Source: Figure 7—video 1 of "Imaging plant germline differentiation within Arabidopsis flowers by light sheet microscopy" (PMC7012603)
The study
The authors develop light sheet microscopy for live imaging of germline cells inside Arabidopsis floral buds, and test its use for following meiosis, protein localization and mutant phenotypes. Buds are detached, the sepals are removed to expose the anthers, and the bud is embedded in agarose medium.

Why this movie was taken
It is the wild-type reference for a comparison with smg7-1 meiotic mutants, which are not shown here. Single panel, wild-type plant. Magenta is HTA10:RFP, a tagged histone H2A marking chromatin in nuclei throughout the flower, including the pollen mother cells (male meiocytes) inside the anther. Green is autofluorescence (488 nm excitation), not a tagged protein. Taken with a 10x objective; scale bar 10 µm. The printed clock runs from 0.0 to 158.0 min. The caption gives 2 min intervals, but the number of distinct frames suggests about 0.5 min steps, so the interval is unsure; read times from the clock. Some frames are repeats.

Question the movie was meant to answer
How do the chromosomes of wild-type pollen mother cells behave during meiosis, and with what timing and synchrony between cells?

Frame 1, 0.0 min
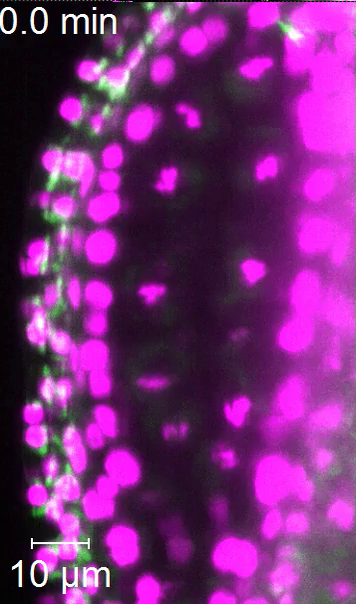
This is one pollen sac of an anther, sliced lengthwise, where the male germline is dividing inside nursing somatic tissue. The thin outer wall layers carry small HTA10:RFP nuclei among autofluorescent material, probably plastids. Inside them, a row of large, bright nuclei lines the sac, matching the tapetum, which feeds the meiocytes and whose nuclei are known to become polyploid. The pollen mother cells fill the dark centre, and only their chromatin is marked, so cell borders and spindles must be inferred.

Each meiocyte normally pairs its homologues into five bivalents, aligns them on a spindle, separates homologues in meiosis I and sister chromatids in meiosis II, and yields four haploid spores. The recording asks how fast these steps run and how closely neighbouring cells keep time.

The meiocytes have already lost their round interphase-like nuclei. Most hold one compact, lobed chromatin mass about 4–6 µm across, and one forms a narrow bar, as expected of a metaphase plate seen edge-on. Single masses rather than paired plates favour late prometaphase or metaphase I. A few clusters look looser or dimmer, which could mean different timing, orientation or depth. The cells therefore start at roughly similar stages, though a still image cannot establish synchrony.

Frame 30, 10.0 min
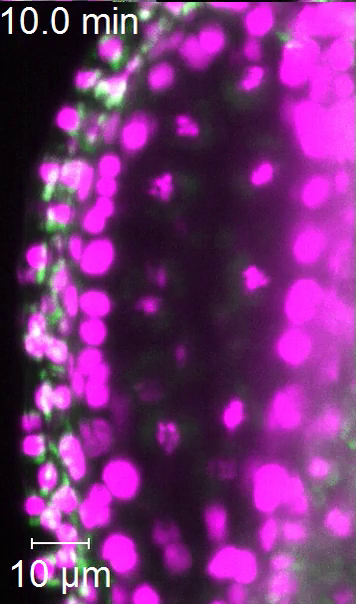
The meiocytes are still holding at late prometaphase or metaphase I: after 10 min, none has pulled its chromatin into two lastingly separate sets. Their chromosomes are far from still, though. The loose cluster low in the sac shows two side-by-side groups at 4–6 min, then closes into a ring-like cluster. A meiocyte near the upper tapetum briefly looks double at 6 min and is a lobed mass again at 10 min. Such reversals argue against anaphase and suggest bivalents rocking or rotating under spindle tension, probably before all homologues are stably attached to opposite poles.

The edge-on plate fades and broadens without forming two sets. Beside the outer tapetum a second mass brightens next to an existing one while the first shrinks; their spacing is not that of a separating pair, so a neighbouring cell entering the section is more likely. The tissue also slides about 1.4 µm along the sac in these 10 min, which makes tilt or focal drift likely.

Two adjoining tapetal nuclei gradually dim, and a third appears next to them, but dark boundaries keep all of them apart and none shows condensed chromosomes. Movement out of the section therefore fits better than fusion or mitosis.

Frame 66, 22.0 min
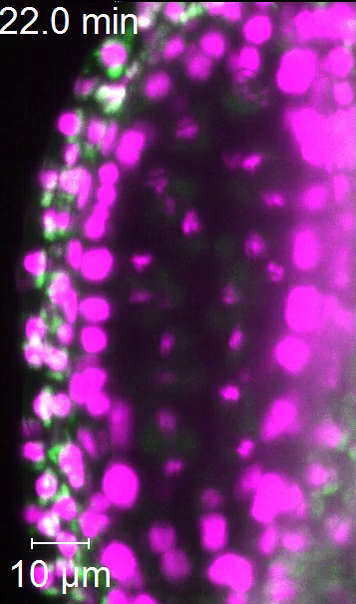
Many of the meiocytes have entered anaphase I within a few minutes of one another. Through 16 min most still hold a single mass. At 18 min the large meiocyte low in the sac, near the inner tapetum, has split into two sets 4.6 µm apart, which reach 8.3 µm at 20 min and 9.8 µm at 22 min. The former ring-like cluster stretches at 18 min and is two sets 6 µm apart at 20 min and 8 µm at 22 min, while a cell higher up separates about 2 min later than the first. Others loosen or form pairs, and some remain ambiguous. Unlike the earlier doubling, these gaps keep widening, at nearly 2 µm per minute at first.

Separase presumably cut arm cohesin, freeing homologues while protected centromeric cohesin kept sister chromatids together. Such near-synchrony fits a shared cell-cycle state, perhaps helped by cytoplasmic channels between meiocytes.

In the former ring-like cell, faint autofluorescence lies on both sides of the spindle axis between the sets, with a weaker gap where the spindle should be. Organelles may be gathering at the midzone but kept out of its centre by microtubules, which are unlabelled.

The dimming tapetal pair has almost gone, leaving one narrow nucleus, while a long nucleus appears just inside it. This again points to movement through the section.

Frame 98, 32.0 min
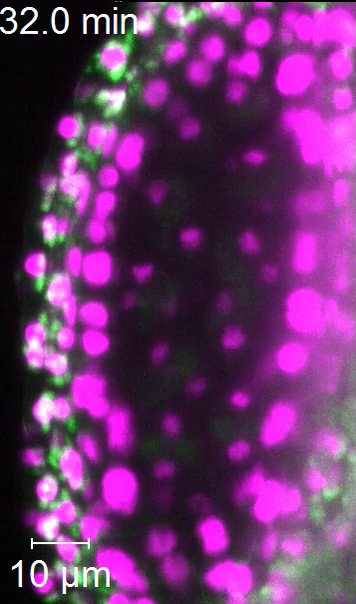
The meiocytes have finished pulling homologues apart and are settling into telophase I, heading for the short interkinesis before meiosis II. The pair beside the inner tapetum stops separating at 9.8 µm by 22–24 min, then draws back slightly to about 8.5 µm by 28–32 min. Its anaphase movement is over, and the spindle that held the sets apart is probably relaxing, though tilt could shorten the distance too. Between about 24 and 30 min, many angular sets become rounder, smoother and dimmer, as expected if chromosomes partly decondense while nuclear envelopes re-form, although no envelope is marked. The rounding is broadly synchronous, but a few sets remain narrow or V-shaped, through lag or viewing angle.

In the former ring-like cluster, faint chromatin between the poles is gone by about 26 min. Late homologues may have joined a pole, or they left the section.

Weak autofluorescence persists between several pairs, strengthening the organelle-band idea. In the former ring-like cell it still forms two patches flanking the axis. In plants with simultaneous cytokinesis, such a band is known to separate the two nuclei in one shared cytoplasm until after meiosis II (PMC9640475).

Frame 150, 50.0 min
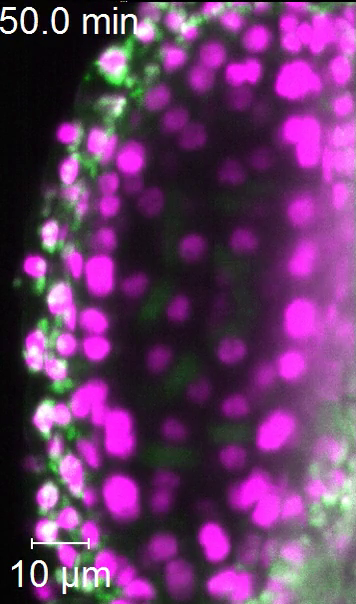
The meiocytes have entered interkinesis, the short pause between the divisions, and each now holds two rounded nuclei in what is probably still one shared cytoplasm. The compact chromatin sets swell from roughly 3 µm at 32–36 min to 4 µm by 44 min and slightly more by 50 min, as expected when HTA10:RFP-marked chromosomes partly decondense inside re-formed envelopes. They dim little further during this swelling; most of the dimming came earlier, as the sets rounded. One nucleus keeps dark gaps between its chromatin patches, so decondensation looks incomplete. The narrow and V-shaped sets also round up, making brief lag or orientation the likely reason they differed.

Meanwhile, the diffuse autofluorescence between sister nuclei sharpens by 40–44 min into bars about 8 µm long, lying across the axis of each pair in several cells. In the former ring-like cell, the weak gap on the axis lasts until about 34 min and is filled by 40–44 min, as if organelles close in once the spindle has gone. This strongly supports an organelle band, probably including plastids. From other work, such a band keeps the two meiosis II spindles apart (PMC12589714) and helps share out organelles. The pair by the inner tapetum stays about 9 µm apart, and no nucleus has clearly recondensed, so meiosis II has not visibly begun.

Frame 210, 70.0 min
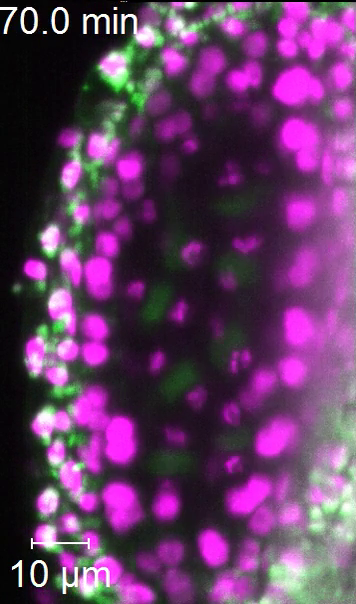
The meiocytes have left interkinesis and are starting meiosis II. Their paired nuclei stay round and diffuse through about 62 min, and the first looks smaller and more compact at 66 min. By 70 min nearly all have become bright, angular clumps about 3-4 µm across. Rounded interkinesis nuclei therefore lasted roughly 30 min, while most of the visible recondensation took about 4 min. Renewed CDK activity probably drives condensation and envelope breakdown, though neither is marked. Tapetal nuclei stay smooth, so this is not a change of focus.

Both nuclei of several pairs condense together, as expected in one shared cytoplasm, and neighbouring cells keep similar time. Several sets form rings or lobed clusters, fitting late prophase II or prometaphase II. One forms two short parallel strands, which could be early sister separation or just chromosome arrangement.

The organelle bands persist, now thicker and brighter in several cells. The pair by the inner tapetum remains about 9 µm apart, so the two future spindles should stay separated.

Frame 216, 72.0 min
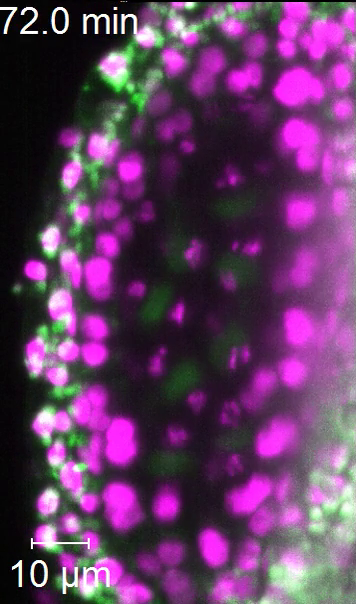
The meiocytes are moving through what looks like prometaphase II, with their chromosomes now coming apart as individual bodies. In two minutes, the ring near the inner tapetum opens into a rosette of separate spots, and the V-shaped set higher up breaks into a larger cluster and a small body about 3 µm away. Another set, beside an organelle band, stretches and gains a small body at one end. Each set should hold five chromosomes, each still two joined sisters, so the spots are probably whole chromosomes freed by envelope breakdown and being pulled about by spindle microtubules before alignment.

One set on the far side of a band narrows into a brighter bar, perhaps an early metaphase II plate seen edge-on, or just a rotated cluster. The two parallel strands stay about 2 µm apart, which weakens the idea of early sister separation. The organelle bands hold their position, still lying between the paired sets.

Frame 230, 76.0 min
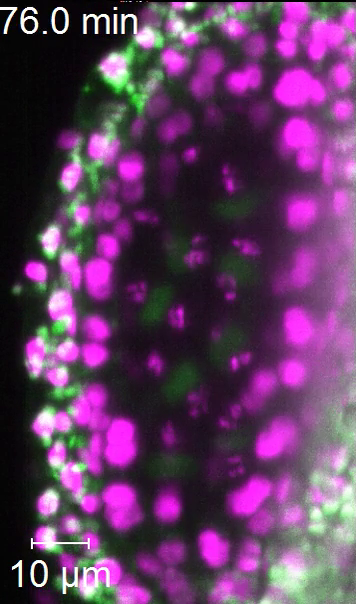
The meiocytes are still gathering their chromosomes on the meiosis II spindles, at late prometaphase or early metaphase II. At 74 min the stray body beside one organelle band has rejoined its set, and by 76 min the small body of the formerly V-shaped set lies against its main cluster. Both fit congression.

Not every set is compact yet. Two sets higher in the sac have become doubled, with parts about 2.5–3.5 µm apart, but the parts are very unequal: the smaller body holds only about 15–25% of the HTA10:RFP signal of its set. That is close to one chromosome in five, so a single late chromosome still moving toward the plate explains it better than anaphase II, which should give two equal halves.

In the meiocyte with the brightest band, the bar seen through 74 min opens by 76 min into a bright strand and a dimmer one less than 2 µm apart, and its partner across the band opens into about three spots. These plates are probably turning toward the viewer, or their chromosomes are spreading, since neither shows two matching sets. The earlier parallel strands have not moved farther apart either. Other sets remain single clumps, so alignment is not perfectly uniform.

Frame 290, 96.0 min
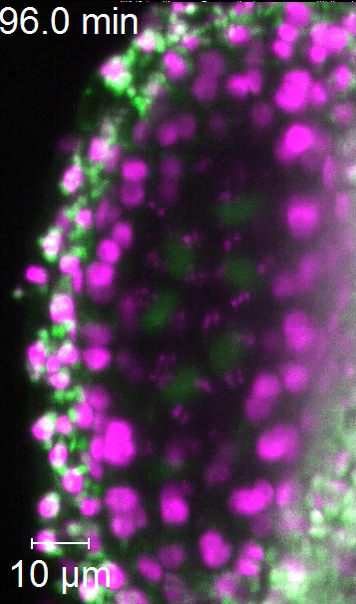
The meiocytes hold at metaphase II until about 90 min and have now entered anaphase II. During the hold, several sets resolve into separate spots. The one just above the uppermost band shows about four or five from 82 to 90 min, close to the five chromosomes expected, and both sets beside the brightest band form rings or rosettes. No gap widens steadily, so these are chromosomes settling on, or turning with, their spindles.

Release is then abrupt. A set low in the sac, near the inner tapetum, is double by 92 min. In a meiocyte higher up, one set is single at 92 min, two small groups 3 µm apart at 94 min, and 6.4 µm apart at 96 min, nearly as fast as in anaphase I. Several other sets split in the same step into smaller, fainter groups, as expected when each holds half the chromatin. Both sets beside the brightest band stay clumped through 94 min and fade into scattered bits at 96 min, probably dividing out of the section plane. Separase has probably cut the centromeric cohesin once all kinetochores were attached, and both halves of a cell share that signal. Anaphase II thus follows anaphase I by roughly 75 min, again within about 4 min across the sac and with the lowest cells slightly ahead.

The organelle bands remain as broad ovals, probably still separating the two spindles. The lowest sets then blur away, partly through drift.

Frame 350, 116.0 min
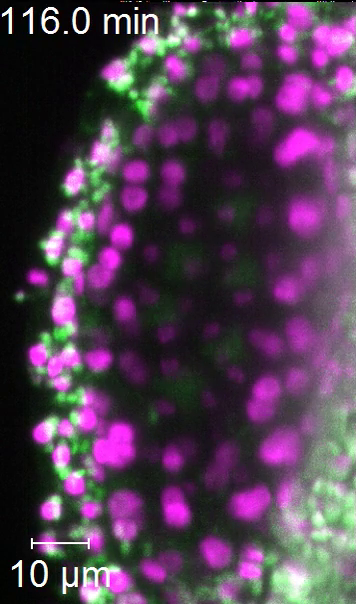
The meiocytes have completed the second separation and are passing through telophase II, each presumably rebuilding four haploid nuclei in one cytoplasm. In a clear pair the sister sets reach 8–9 µm apart by 98–100 min and go no farther. The scattered chromatids of 96 min gather into compact clumps about 2 µm across by 100–104 min. From about 106 to 110 min these lose their angular outlines, and by 116 min they are smooth, dim nuclei about 2.5–3 µm across. This fits decondensation inside re-forming envelopes, and the small size compared with the 4–4.5 µm interkinesis nuclei fits half the chromatin each. Neighbouring cells round up together, so synchrony persists to the end of meiosis.

The organelle bands, steady through metaphase II, start to fade at about 100 min as the sister sets compact. By 112–116 min they have lost a third to half of their contrast in most cells and become broad central patches, with haploid nuclei bordering them and some lying over them. Autofluorescence in the anther wall does not fall, so bleaching is an unlikely cause. In other plants with simultaneous cytokinesis, organelles leave the band and fill the space between the four nuclei (PMC9640475), which would explain both the fading and the new shape, though focal drift may contribute. No new walls are visible, so cytokinesis cannot be judged.

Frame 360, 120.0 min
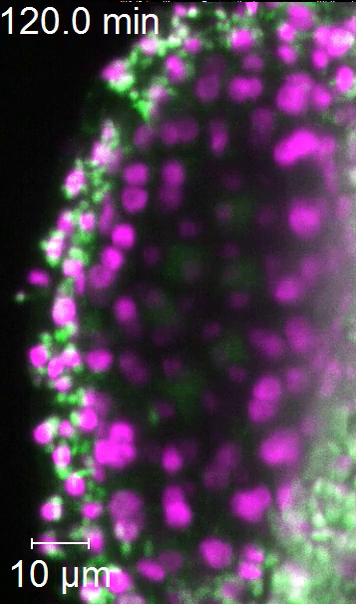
The meiocytes are in late telophase II, or just after it, with their new haploid nuclei holding position. Over these 4 min the small nuclei stay round, smooth and dim, about 3 µm across, and none visibly moves relative to its neighbours beyond a slight shift shared with the tapetum and wall layers. The spindles have therefore probably finished moving chromatin, and what remains is slow decondensation and nuclear assembly. Their HTA10:RFP signal falls slightly, by about a tenth.

The faint nuclei over the former organelle bands persist, surrounded by diffuse autofluorescence. Their persistence supports a three-dimensional arrangement of four nuclei around and over one organelle mass, rather than passing flicker. The autofluorescence keeps a central patch in each clear meiocyte, so the organelles have been rearranged rather than lost.

In other Arabidopsis work, microtubule arrays radiating from the four nuclei mark where cytokinesis will cut the cell into spores. Neither microtubules nor walls are labelled here, so whether that has begun cannot be told.

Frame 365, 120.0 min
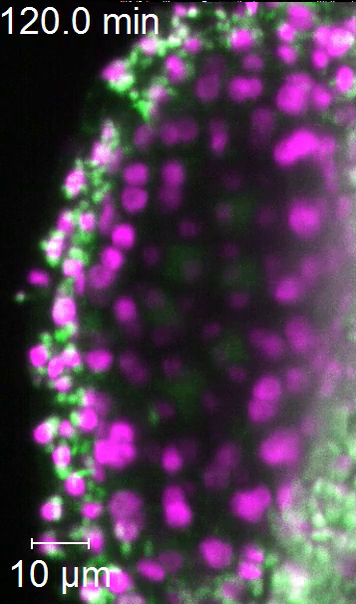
The meiocytes show no further progress here, because the clock stays at 120.0 min and the same moment is repeated. The small, dim haploid nuclei, the diffuse autofluorescence around them and the tapetal nuclei all keep the same positions and shapes. This stillness therefore cannot be counted as a longer pause in late telophase II, and it says nothing new about decondensation, organelle spread or the start of cytokinesis. The evidence for a settled state remains the 116-120 min interval alone.

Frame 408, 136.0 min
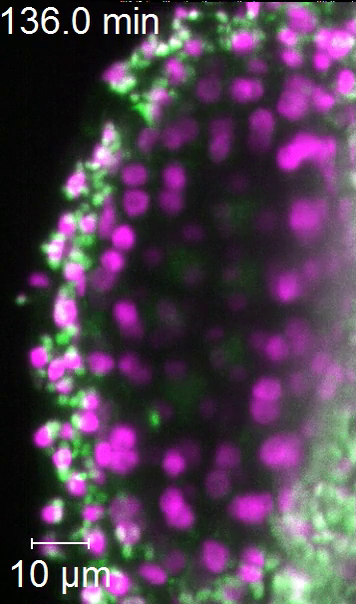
The meiocytes hold their four-nucleus arrangement through 136 min, showing no further division. Most of their haploid nuclei remain round, smooth and about 3 µm across in nearly the same places, so the spacing set by the meiosis II spindles has been kept for some 20 min. They lose about 16% of their HTA10:RFP signal from 120 to 136 min, while nearby somatic nuclei lose about 4%. Bleaching alone is therefore unlikely; continued decondensation or slow focal drift could each explain the rest. Autofluorescence still forms a broad patch at the centre of each clear meiocyte, bordered by nuclei, with no return to a narrow bar. This fits organelles filling the space between four nuclei. No dark furrow or wall can be identified between the nuclei, so cytokinesis remains unjudged.

The tapetum argues for some drift: near both ends of the sac, elongated or single shapes gradually resolve into two adjoining nuclei. In other live imaging of Arabidopsis, all tapetal cells have become multinucleate by the time meiocytes reach diplotene (PMC6559805), so these are probably existing pairs coming into the section; no condensed chromosomes suggest mitosis. One tapetal nucleus has a dark centre, probably its nucleolus, which contains little chromatin.

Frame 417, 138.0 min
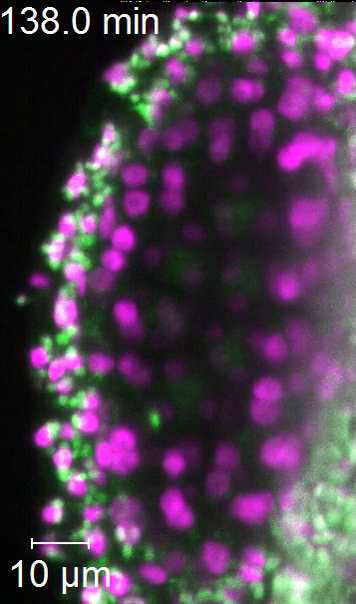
The meiocytes did not visibly change over these 2 min. Their small haploid nuclei stay round, smooth and dim at the same spacing, and the diffuse autofluorescence between them neither gathers into a band nor clears along any line that could be a new wall. No spindle is therefore moving chromatin. Any work still under way, such as nuclear assembly or preparation for cytokinesis, is either too slow to show in one 2 min step or involves microtubules, membrane and callose, which are unlabelled here.

Along the inner tapetum, one large nucleus extends slightly at its lower edge and another shifts a little, while most others hold their shape. This is probably the same slow movement through the section as before, since no tapetal nucleus condenses its chromatin. It also means that small brightness changes in the haploid nuclei should not be read as decondensation.

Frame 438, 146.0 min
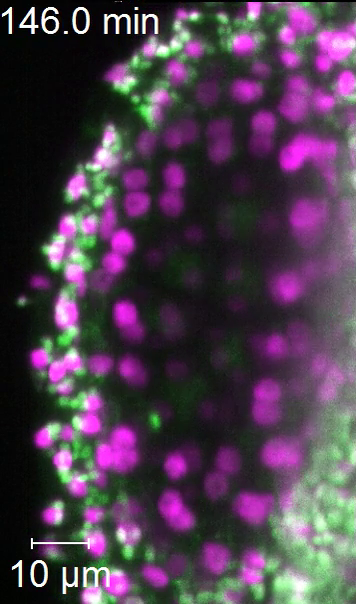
The meiocytes remain in the four-nucleus state, with meiosis visibly finished and no new event over these 8 min. Their haploid nuclei stay faint, round and about 3 µm across, keeping their spacing apart from a slight shift shared with nearby tapetal nuclei. About 50 min after anaphase II, none has recondensed, as expected for cells that have left the division programme. A dim central patch of autofluorescence persists between the nuclei of each clear meiocyte. Cytokinesis may be under way, but no wall or furrow can be identified without a membrane or callose marker.

The clearer change is in the tapetum. Near the top of the sac, several elongated nuclear shapes gradually resolve into adjoining round pairs, while a large, dim nucleus near the lower outer wall fades. Gains and losses together favour slow movement through the section. The smooth, uncondensed pairs again fit existing binucleate tapetal cells rather than new mitoses, although cell borders are unmarked.

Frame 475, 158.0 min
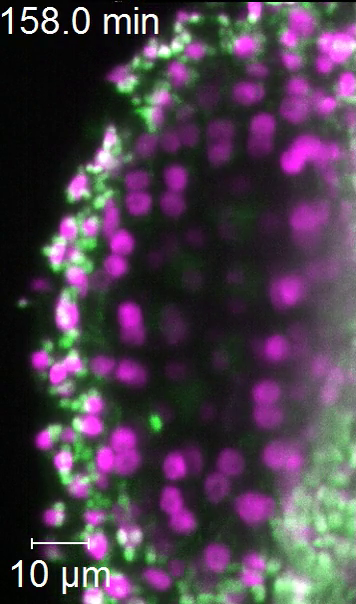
The meiocytes end the recording as quiet sets of haploid nuclei, with no further chromosome movement over these 12 min. Most of their nuclei stay round, faint and similarly spaced about an hour after anaphase II, and none recondenses. Dim autofluorescence still marks the centre of most clear meiocytes. The meiocyte that had the brightest band is the exception: its small nuclei have faded and a larger, oval nuclear shape occupies its place, more likely through focal drift than fusion. No wall or furrow can be made out, so this movie cannot show whether cytokinesis has produced separate spores.

In the tapetum, several joined nuclear shapes become clearer as two rounded lobes, including one beside the lower inner wall and another near the lower outer wall. Their chromatin stays smooth, again favouring existing binucleate cells seen more clearly as the section drifts, although slight separation of the nuclei is possible.

Across the movie, the germline began anaphase I around 18 min, spent roughly 30 min in interkinesis, began anaphase II around 92 min and had rounded haploid nuclei by 116 min. Neighbouring meiocytes usually differed by only 2–4 min, with the lowest cells in the sac among the first each time. That is the close synchrony against which mutants can be judged.

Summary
The pollen sac is a nursing tapetum around meiocytes that divide twice without cytokinesis visible between divisions. HTA10:RFP showed meiocyte chromatin as single compact masses at 0 min, consistent with late prometaphase or metaphase I. Homologues began separating at about 18 min; in the clearest cell the sets were 9.8 µm apart by 22 min and settled at 8.5 µm by 28 min. They then rounded and swelled from about 3 to 4–4.5 µm into paired interkinesis nuclei, with autofluorescent bands, probably organelles, between them. Chromatin recondensed at about 66–70 min and was arranged on what were presumably meiosis II spindles, with late chromosomes joining their sets at 72–76 min. It separated again from about 92 min, leaving small scattered groups at 96 min. Smooth nuclei about 2.5–3 µm across had formed by 116 min, when the bands had become dimmer central patches. The presumed haploid nuclei then stayed quiet to 158 min. Cohesin cleavage, spindle action and envelope re-formation are inferred from other work. Only chromatin and autofluorescence were visible, so cytokinesis could not be judged.

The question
The movie answers this partly, and fairly clearly for sequence and timing. Wild-type meiocytes complete two separations, starting at about 18 and 92 min, with rounded interkinesis nuclei for about 30 min between them (18–22, 34–62, 66–70 and 92–116 min). Most meiocytes in focus change state within 2–4 min of one another, and the lowest cells in the sac are among the first at anaphase I, recondensation and anaphase II. Nothing suggests a further division by 158 min.

It does not show the start of meiosis or separate metaphase from prometaphase cleanly. Separate chromosomes can be made out in only a few metaphase II sets, as four or five spots. Two or three nuclei can be seen around a central patch in the clearest cells, but all four could not be assigned. One sac in one drifting section cannot measure variation between anthers, and comparison with smg7-1 needs its own movie.

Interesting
1. Autofluorescence flanks the midzone on both sides after anaphase I, fills in to a band by 40–44 min, brightens until about 64 min and holds to 96 min. It then loses a third to half of its contrast in most cells by 112–116 min but stays as a patch in the centre of each clear meiocyte. Plastids could be helping to separate the spindles, then filling the space between four nuclei. I am confident of the pattern, and the anther wall does not dim, so bleaching does not explain it. I am less sure of identity or function. Plastid and mitochondrial markers, with mutants that lose the band, such as *jason* (PMC12589714), would test this.

2. Chromatin masses briefly double and re-merge before both separations, at 4–10 and 72–90 min. In two sets at 76 min the smaller part holds only about 15–25% of the signal, close to one chromosome in five, so late congression of single chromosomes is likely before meiosis II. Confidence is moderate, since rotation and drift could mimic some cases. Faster volumetric imaging with centromere and tubulin markers would distinguish these.

3. Tapetal nuclei increasingly appear as adjoining pairs, clearest at 158 min, without visible condensation. They are probably existing binucleate cells drifting into view, because tapetal cells are already multinucleate by diplotene in other Arabidopsis imaging (PMC6559805) and none here shows condensed chromosomes. Late separation of paired nuclei remains possible. Confidence is moderate. A membrane marker and full z-stacks would decide.

